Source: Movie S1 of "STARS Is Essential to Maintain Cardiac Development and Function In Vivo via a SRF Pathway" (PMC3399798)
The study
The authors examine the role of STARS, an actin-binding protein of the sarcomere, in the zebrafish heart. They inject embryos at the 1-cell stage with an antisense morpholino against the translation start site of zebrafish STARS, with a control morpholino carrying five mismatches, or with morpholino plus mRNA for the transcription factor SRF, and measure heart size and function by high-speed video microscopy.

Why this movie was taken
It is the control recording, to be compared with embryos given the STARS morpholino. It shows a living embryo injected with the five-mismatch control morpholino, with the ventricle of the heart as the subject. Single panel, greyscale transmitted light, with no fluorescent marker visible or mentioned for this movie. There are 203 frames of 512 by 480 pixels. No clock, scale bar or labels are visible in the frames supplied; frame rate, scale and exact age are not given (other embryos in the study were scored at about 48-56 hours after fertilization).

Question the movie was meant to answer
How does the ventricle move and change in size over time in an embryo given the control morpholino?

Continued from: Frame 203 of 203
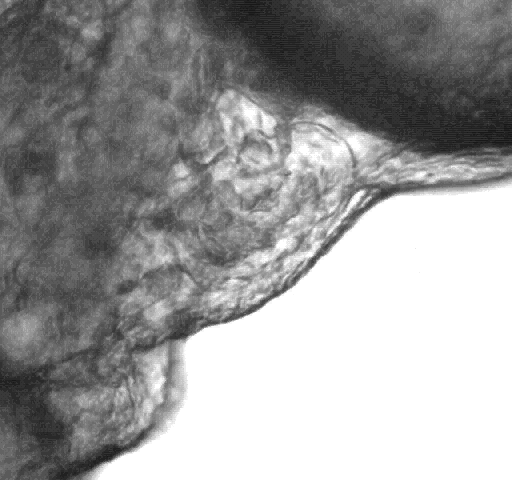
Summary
The embryonic heart works as a two-chamber pump in which atrial muscle loads a relaxed ventricle, which then shortens and ejects. Chamber identities here are inferred from position and the order of filling. The beat repeats every 52 frames with almost no variation. In each cycle the ventral contents, presumably blood, start to move at about frames 46, 99 and 150, and the outer arc, probably ventricular wall, then retreats from the yolk for about 28 frames (50–78, 102–130 and 154–182; a first retreat is under way at frame 2 and ends near frame 26). Contents beside the yolk darken gradually meanwhile, so the atrium probably fills during ventricular systole. At about frames 28, 81, 131 and 184 the tissue nearest the yolk pales as dark contents move away from it and round up a chamber near the canal, probably the atrium contracting from its inflow end. The arc turns outward within a few frames and completes its main advance in about a dozen (30–41, 82–93, 134–145 and 186–197). The contents then stand still briefly before the next contraction. Frame 1 is out of sequence: it matches the frame that should follow 203, so those two cannot be used to time four cycles. Without a frame rate, 52 frames gives no heart rate. Calcium, myosin, STARS and SRF activity are known from other work and are not visible here.

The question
The movie answers the question partly. The probable ventricle cycles regularly: it shortens over roughly half of each cycle, refills in a little over a fifth, and spends the rest at or near full size. Its outer wall returns to the same outermost and innermost positions each beat, to within about 2% of its travel, with no progressive enlargement or failing contraction. Timing and sequence are therefore clear. Absolute size, ejection fraction and heart rate are not, because scale and frame rate are missing and overlapping chambers hide much of the border. This recording alone cannot show what STARS loss changes.

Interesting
First, as the ventral side starts to contract, the outer arc bulges outward by under a tenth of its travel for about four frames (peaks near 49, 101 and 153) before it retreats. Ventral wall shortening first and pushing blood toward wall still relaxed could cause this, as could the relaxing atrium. The bulge is well supported, its cause is not. Calcium or voltage imaging with a myocardial reporter would separate them.

Second, about 18 frames, a third of the cycle, separate the first paling at the inflow end of the atrium from the first ventral movement, and the contents are nearly motionless for about four frames of it (42–45, 94–97 and 146–148). Slow conduction in the atrioventricular canal is known at 48 hours (PMC2430899) and could set this interval. I am confident of the pause and less so of the cause; optical mapping across the canal in this embryo would test it.

Third, a pale band separates the dark contents from the outer wall of the rounded atrial chamber (frames 84–85 and 189). It may be cardiac jelly, which is known between the two layers at about this age (PMC11266798), with low confidence, because overlapping walls could produce it. Endocardial and myocardial reporters imaged by light sheet, or hyaluronidase treatment, would test this.

